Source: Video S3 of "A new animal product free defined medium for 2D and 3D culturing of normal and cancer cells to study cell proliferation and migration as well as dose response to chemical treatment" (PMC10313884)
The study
The authors made a culture medium in which serum is replaced by known chemicals and human proteins. They test it on several normal and cancer cell lines in 2D and 3D, using growth curves, drug dose responses and time-lapse imaging.

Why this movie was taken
It is one of a set showing how different cell lines behave in routine culture, between the usual static checks under a microscope. The cells are human breast cancer MDA-MB-231 cells, untreated, on flat tissue culture plastic in the defined medium. Before imaging, cells were left 24 h to attach. This is phase holographic (label-free) microscopy: there is no dye or fluorescent marker. The signal comes from the phase shift of light passing through the cell, so thicker parts show strongly and very thin parts of the cytoplasm may not be seen. The colours are false colours. Single panel; images every 5 min for 72 h according to the supplement, though about half of the file's 865 frames seem to be repeats. No clock or scale bar is visible.

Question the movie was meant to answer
What do individual MDA-MB-231 cells look like and do over three days in this medium?

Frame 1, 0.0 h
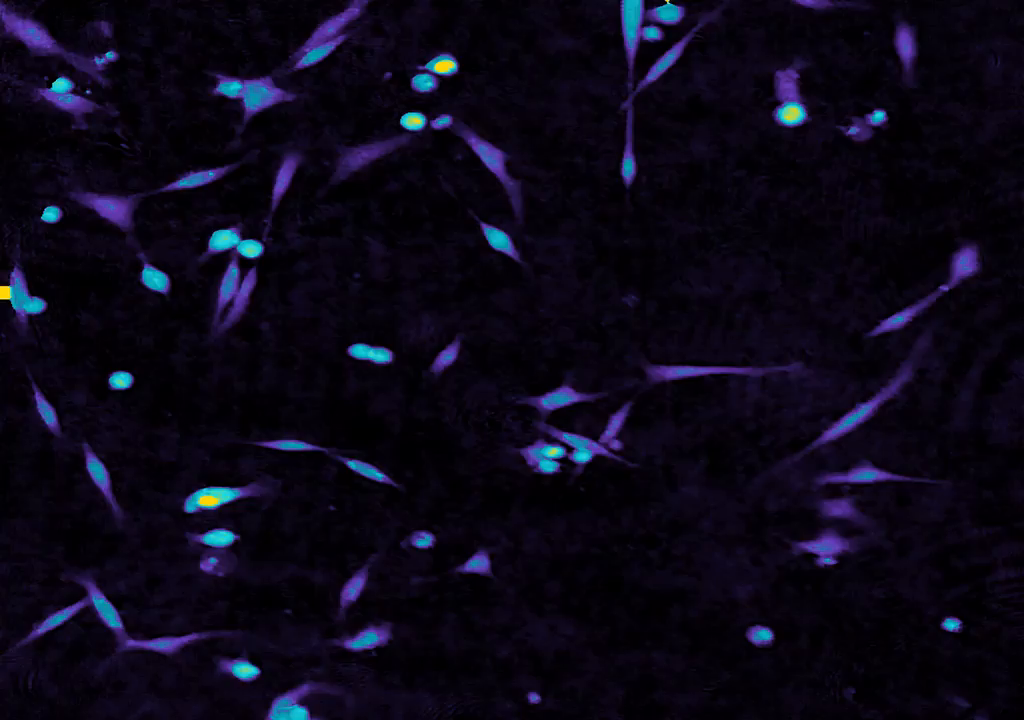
MDA-MB-231 cells are a triple-negative breast cancer line with a mesenchymal character: in other work they express vimentin and little E-cadherin, so they migrate mostly as individuals instead of forming an epithelial sheet. Such a cell normally pushes out an actin-driven front, grips the substrate through integrins, and pulls its rear in by myosin contraction. To divide, it loosens its adhesions, rounds up, splits and respreads. Serum usually supplies the adhesion proteins and growth factors for this; here defined components must do so, and the movie asks whether single cells can stay attached, move, divide and survive for three days.

After 24 h of attachment, most cells have spread and polarised, so adhesion and cytoskeletal organisation work in this medium. They are spindles or triangles with a thick central body, probably around the nucleus, and thin processes; one in the close-up has drawn out a very long, slender extension. The cells are sparse, with plenty of free plastic, and neighbours touch mainly at their tips or in small loose groups. A minority are compact and optically thick. These could be mitotic, weakly attached or dying, and the touching round pair may be new daughters; only their later behaviour can tell.

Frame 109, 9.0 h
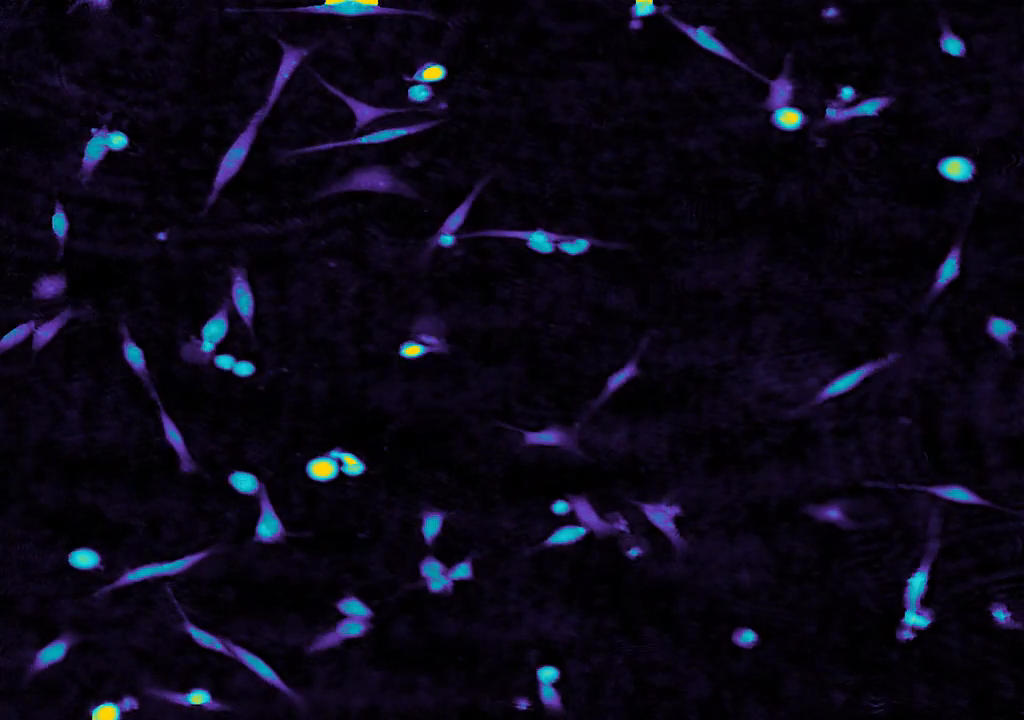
Complete mitosis followed by readhesion is already under way, so the defined medium supports the cell cycle and adhesion from the first hours. I can follow about six cleavages before 9 h. At the left, a tapered cell is round for roughly half an hour, splits at about 5.1 h, and its daughters have flattened by 6.0 h. At the upper left, a spindle is round from 4.8 h, splits by 6.7 h, and both daughters flatten by 8.0 h. Near the lower edge, a migrating spindle rounds within half an hour and is two compact cells by 7.8 h, and in the close-up a round cell is replaced by two at 9.0 h. Other spindles keep crawling through the open spaces, lengthening and shortening their processes, as expected if actin-driven protrusion alternates with rear contraction.

Some round cells are not in ordinary mitosis. The thickest one in the close-up retracts early, then stays round for over seven hours as small compact bodies gather around it; mitotic arrest, poor adhesion or death is possible. A faint disc with one dense spot drifts intact, probably a dead cell that has lost dry mass. The earlier round pair also stays compact for hours, weakening the new-daughter reading.

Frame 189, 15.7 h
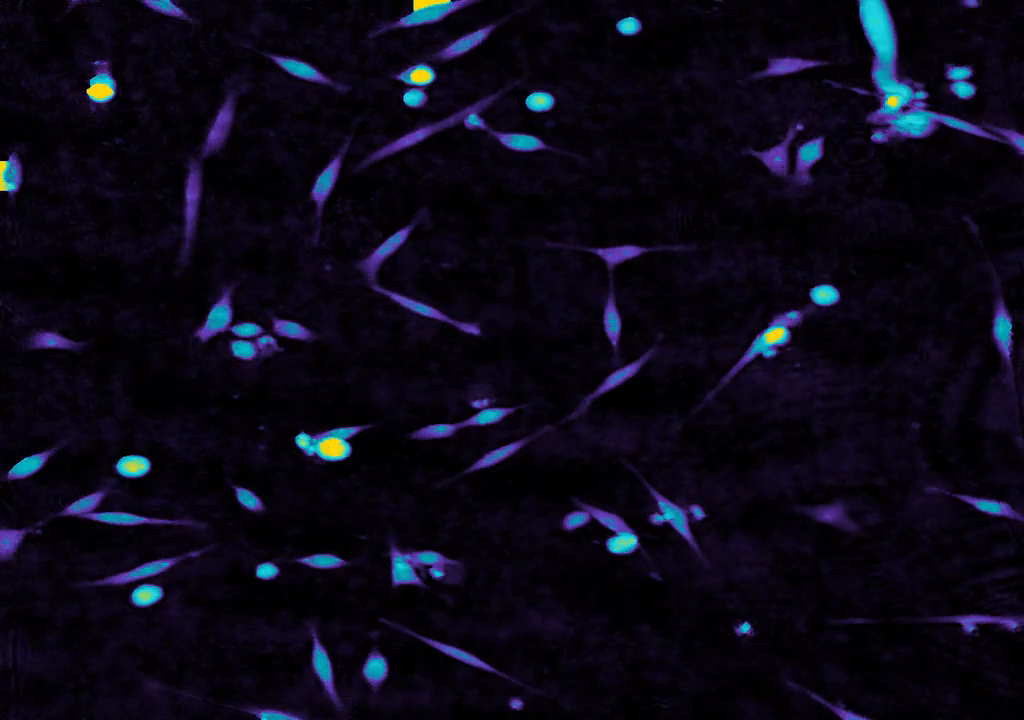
The cells go on dividing and readhering, but not all at one pace. At the left, a spindle rounds within an hour, splits by 10.0 h, and its daughters are flattening by 10.8 h and look like spindles by 11.3 h. The compact pair seen at 9 h has already flattened along a neighbouring spindle by 10 h. A second rounded cell stays round for about three hours before giving way to two small cells at 13.2 h, as a spindle that had pressed against it slides away; one compact cell still lies nearby at the end. At the upper right, another round cell splits at about 15.6 h. In other work, mitotic cells can bind matrix but cannot link newly bound integrins to actomyosin, which keeps them from spreading (PMC10104879); daughters here probably regain that link as mitosis ends, at different rates.

The thickest round cell still neither divides nor spreads, and a round pair near the top stays put too. Such persistence points to arrest, poor adhesion or death rather than normal mitosis. Near the bottom right, a small round body shrinks to a ragged remnant, probably a dying cell. At the upper right, cells gather into a cluster; the large thick strand joining it later is of uncertain identity.

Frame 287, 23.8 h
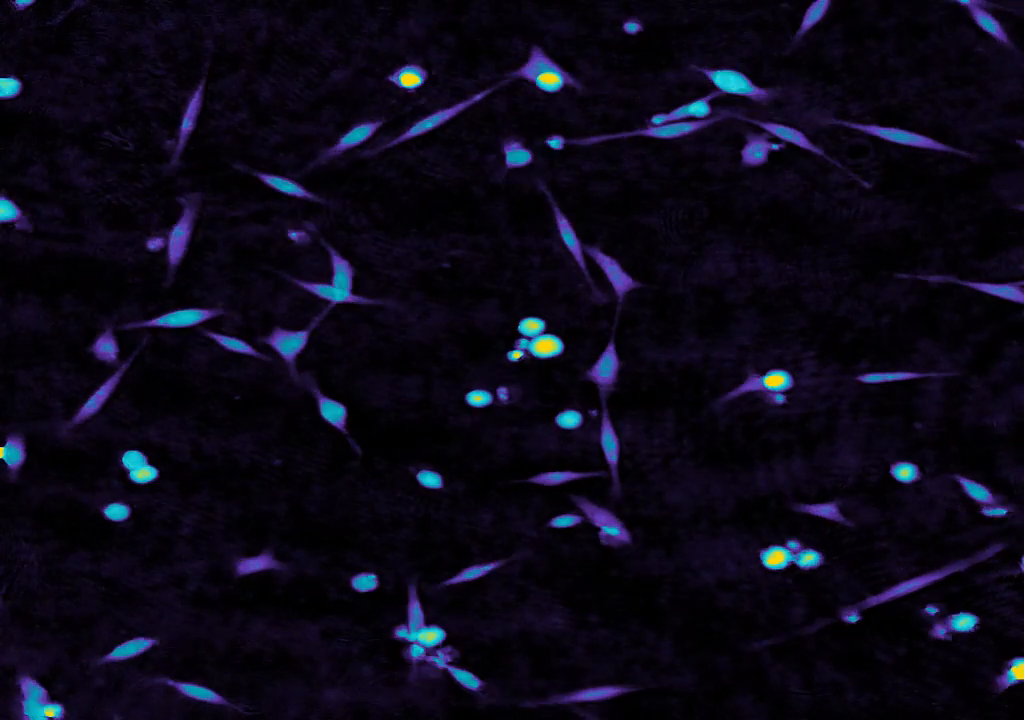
The culture now holds two populations: spindle cells that keep crawling and linking tip to tip, and compact cells that fail to respread. The thickest cell, round for over 20 hours, is now very unlikely to be in ordinary mitosis. It travels several of its own diameters without visible processes while spindle neighbours press against it and then leave, so it is probably weakly attached and towed or pushed. Its persistent thickness suggests that its membrane still holds in dry mass, whereas the faint, grainy discs elsewhere have probably leaked theirs after death.

Division continues unevenly. Below the centre, a round cell beside a spindle splits by 16.5 h, and its daughters have flattened by 18.0 h. At the lower left, another splits by 17.3 h, and one daughter is spreading by 18.3 h. At the left, by contrast, a cell that stayed round for at least four hours first cleaves at about 19.8 h; its two touching daughters remain round at 23.8 h, so readhesion may be slow or failing there.

At the upper right, the cluster loosens into spindles and the thick strand leaves view, its identity still unresolved. Of the round pair near the top, one cell stays put while a triangular neighbour touches the other at about 17 h and carries it away.

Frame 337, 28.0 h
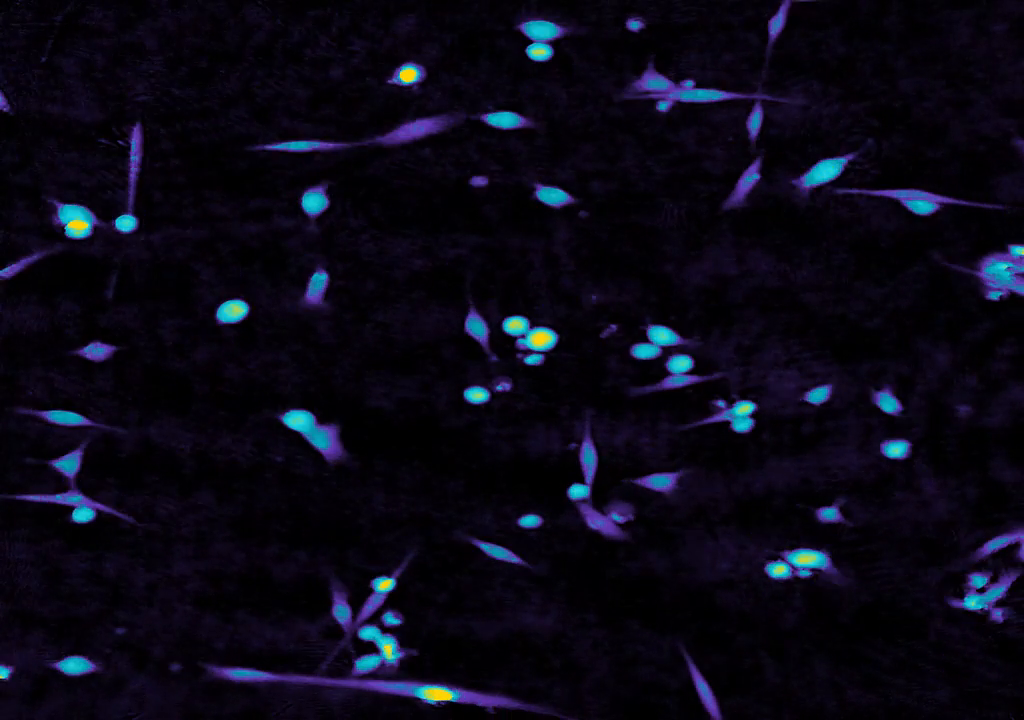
Daughter-cell readhesion is slow here, but it succeeds, which corrects my doubt about the compact pair at the left. By 24.5 h those cells have moved apart with a bridge-like connection between them, and by 25.2 h the lower one has drawn out long processes. The upper cell looks rounder against it for over an hour, then flattens; by 28.0 h they are probably the spindle and the touching triangle. Adhesions and polarity are thus rebuilt, at different rates even between probable sisters.

Nearby, a spindle pulls in its processes after 26.6 h and is a thick oval by 28.0 h, consistent with mitotic entry, though without a division yet it could be simple detachment.

The thickest round cell neither divides nor spreads, so its block persists. Near the lower right edge, a compact cell gives way to a ragged mass, probably a dying cell. At the bottom, a body several times longer than neighbouring spindles enters; it could be a giant, perhaps polyploid, cell or overlapping cells.

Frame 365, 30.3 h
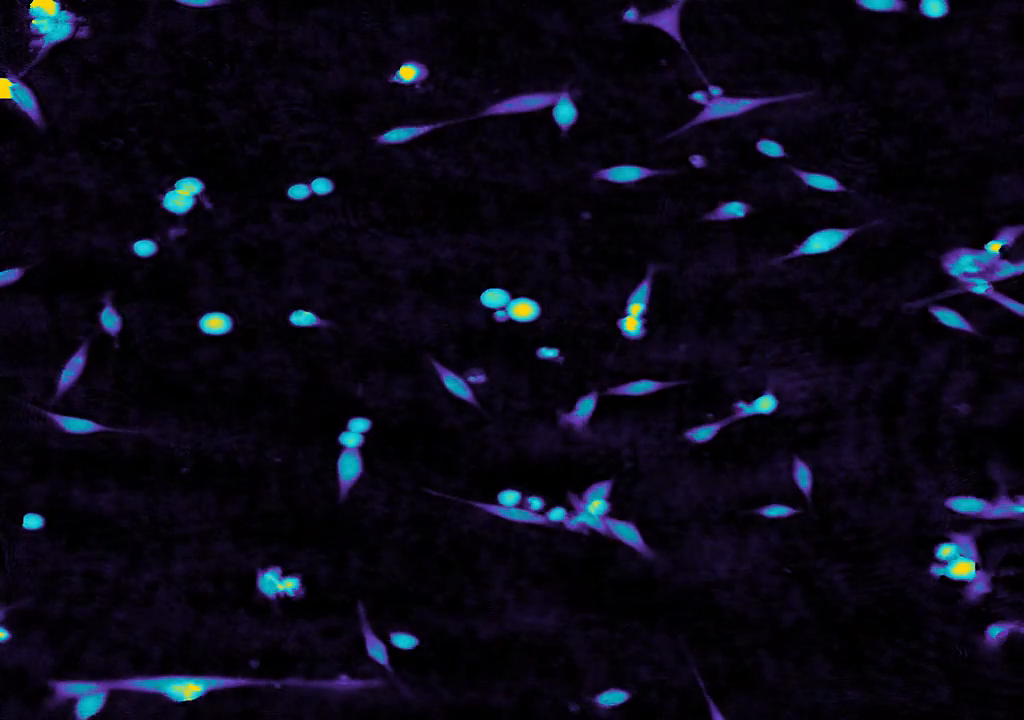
Two clear state changes occur here: mitosis at an ordinary pace, and fast respreading of compact cells. At the upper left, a pear-shaped cell loses its short processes and is round by 28.8 h; between 29.9 and 30.3 h it is replaced by two touching small cells. That gives about one and a half hours of rounding, so spindle assembly and cytokinesis can run normally in this medium. Left of centre, a round cell lying against a spindle gives way to two small bodies by 29.6 h, probably another division.

At the right, an isolated compact cell stays round until 28.8 h, puts out processes by 29.2 h and is a long spindle by 29.6 h. Thus some compact cells are viable, and adhesion and polarity can return within an hour.

The thick oval at the left remains undivided, so its mitotic entry is unconfirmed; the thickest round cell is still blocked. The giant body glides along with its thick region, favouring one large cell over chance overlap, though not proving it.

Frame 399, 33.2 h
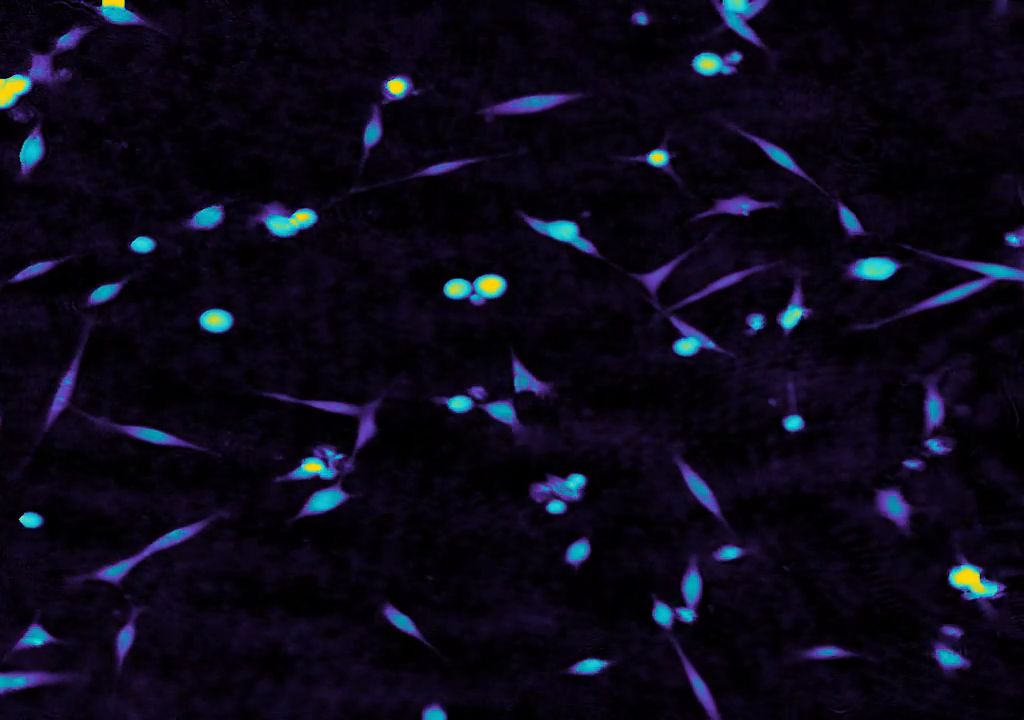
Respreading dominates as compact cells rebuild adhesions and polarity across the culture. Left of centre, the two small bodies from the probable division at 29.6 h give way, beside their spindle neighbour, to flattened and then elongated cells by 33.2 h, strengthening the division reading. Right of centre, a tight chain of compact cells at 30.8–31.2 h opens by 32.2 h into a triangle, a spindle and a thicker cell, so recovery can be quick once it starts. Above that chain, a spindle rounds by 30.8 h and cleaves at about 31.5 h; by 32.5 h one daughter has probably flattened beneath the other, which stays thick.

Rounding is also reversible without division. On the right, a small spindle collapses toward a thin trailing process, is round by 31.8–32.2 h, elongates at 32.7 h and is round with a thread again at 33.2 h. Myosin contraction outpulling weak adhesions is a likely cause, though stress could contribute.

The thick oval at the left remains undivided after five hours, far longer than an ordinary mitosis; a delayed mitosis or simple detachment remains possible. The thickest round cell drifts with its round partner, still blocked. The giant body glides mostly out of view, its ploidy unresolved.

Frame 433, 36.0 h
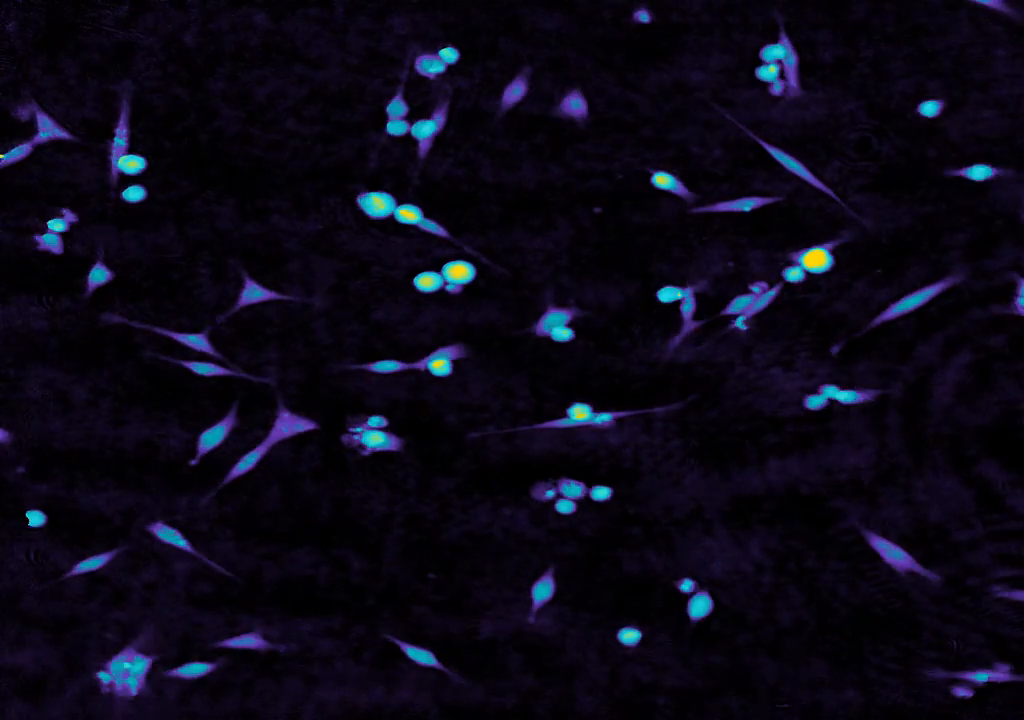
Division succeeds twice here, and the daughters readhere quickly. Near the top, a spindle shortens by 33.7 h, is round at 34.1 h and has split by 34.6 h; its daughters move apart and are flattening by 36.0 h. Rounding thus lasts less than an hour. At the left, the thick oval that has been round since about 28 h lengthens at 34.0 h and cleaves into two equal cells by 34.2 h, which become a triangle and a spindle by 36.0 h. Six hours of rounding before cleavage fits a delayed mitosis, or early detachment followed by an ordinary one; without a DNA marker the two look alike. Respreading in one to two hours argues that daughters' integrin and actin machinery works, even after such a delay.

The thickest round cell and its partner remain blocked, with no spreading or division. At the right, another thick oval becomes rounder and thicker without dividing, so mitotic entry is only possible. Elsewhere, compact cells shift beside spindles, probably towed through weak contacts. A ragged mass now at the lower left may be dying cells.

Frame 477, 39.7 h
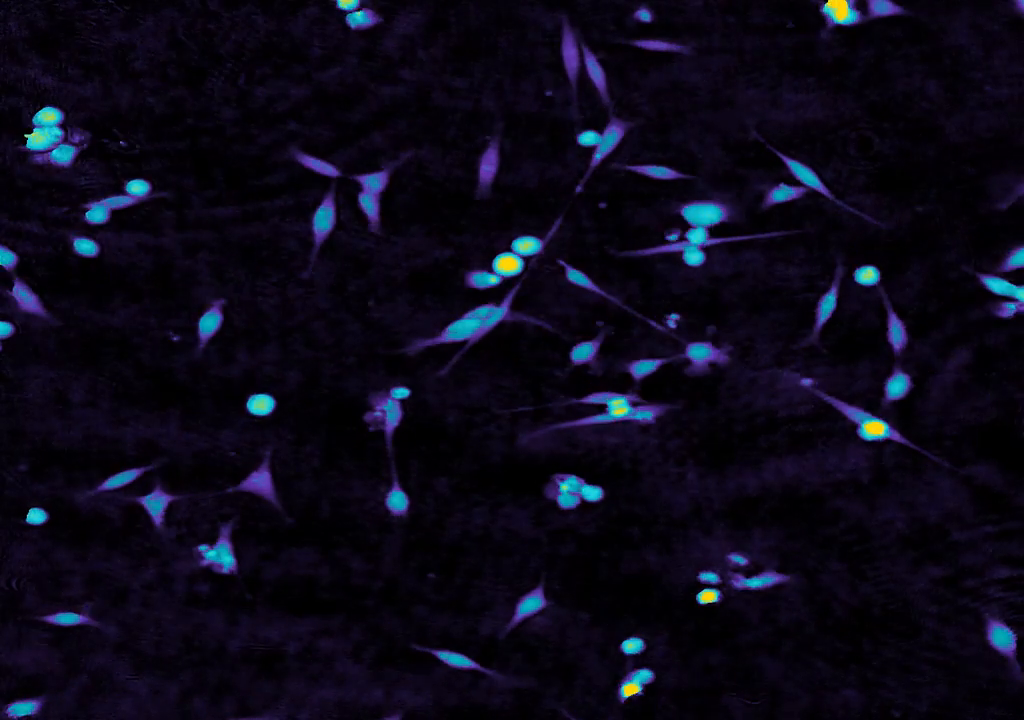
Transport by crawling neighbours dominates this interval. In the close-up, the blocked round cells, probably including the thickest one and its partner, gather into a tight clump by 37.2 h. The clump then moves several cell diameters to a group of spindles, and three round cells sit in a row beside them at 39.7 h. Cells without visible processes probably have too little integrin grip to crawl, so weak cell contacts and neighbours' traction move them.

One cell also divides. Toward the lower right, a spindle shortens by 36.0 h, is round from 36.7 h and has cleaved by 38.0 h. Its daughters begin to flatten at 38.3 h but are compact and touching again from 38.7 h, so their first grip does not hold.

One flattened cell becomes a triangle by 36.6 h, with a compact cell beside and then over it, and crawls on as a spindle. It trails a very long thin process toward the cells it leaves, probably a retraction fibre or tail released slowly. Another spindle enters from the right carrying a thick body, either its own centre or a riding cell.

The ragged mass at the lower left, which I took for dying cells, travels steadily and shows a process by 39.7 h, so it probably includes a living, motile cell carrying debris.

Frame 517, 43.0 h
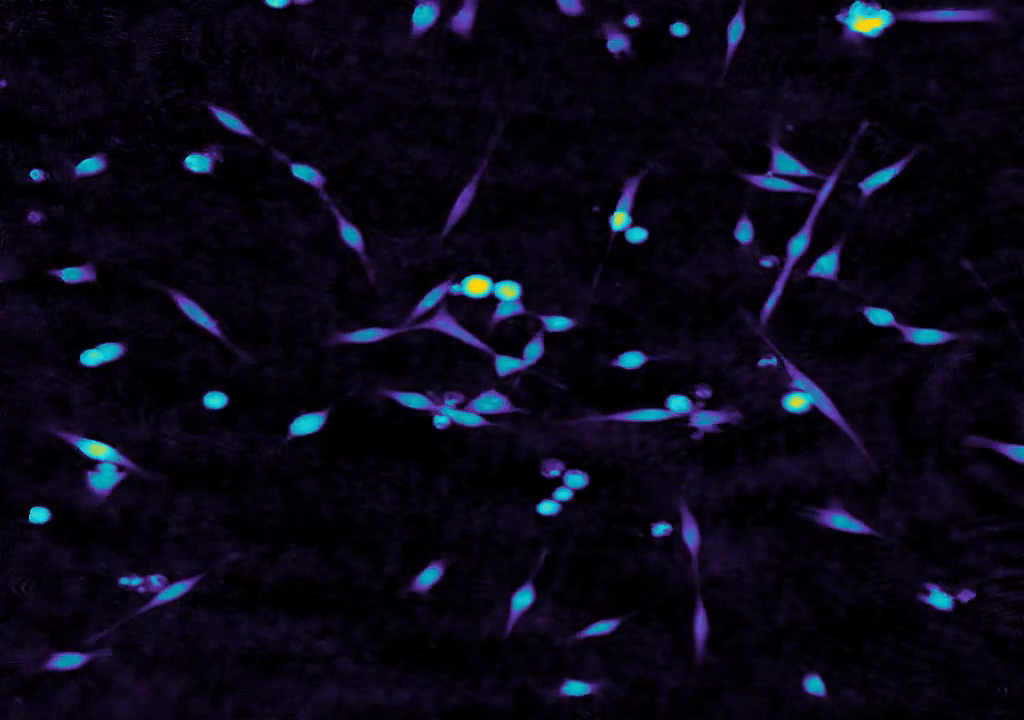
Tension and loss of grip reshape the culture in this interval, and I see no clear new division. In the close-up, the very long tail beside the blocked round cells is mostly gone within half an hour, as expected when rear adhesions give way and myosin pulls the tail in. The blocked pair separates briefly, rejoins and ends up pressed against spindle tips, still not spreading.

The daughters of the 38.0 h division do readhere: compact and overlapping until about 40.3 h, they lie flattened end to end by 41.3 h and become tip-to-tip spindles, some three hours after cleavage.

On the left, a cell tethered below the ragged mass is drawn up against it by 41.3 h; by 43.0 h the group has opened into several flattened and spindle cells with debris among them. This supports living cells carrying dead remnants, as does the lower-left spindle, which now trails its debris.

The thick body on the right-hand spindle now sits clearly at its flank, so it was a riding cell, not that spindle's centre. Below centre, a tight clump loosens into a row without spreading; one member turns faint and grainy, probably dying and losing dry mass.

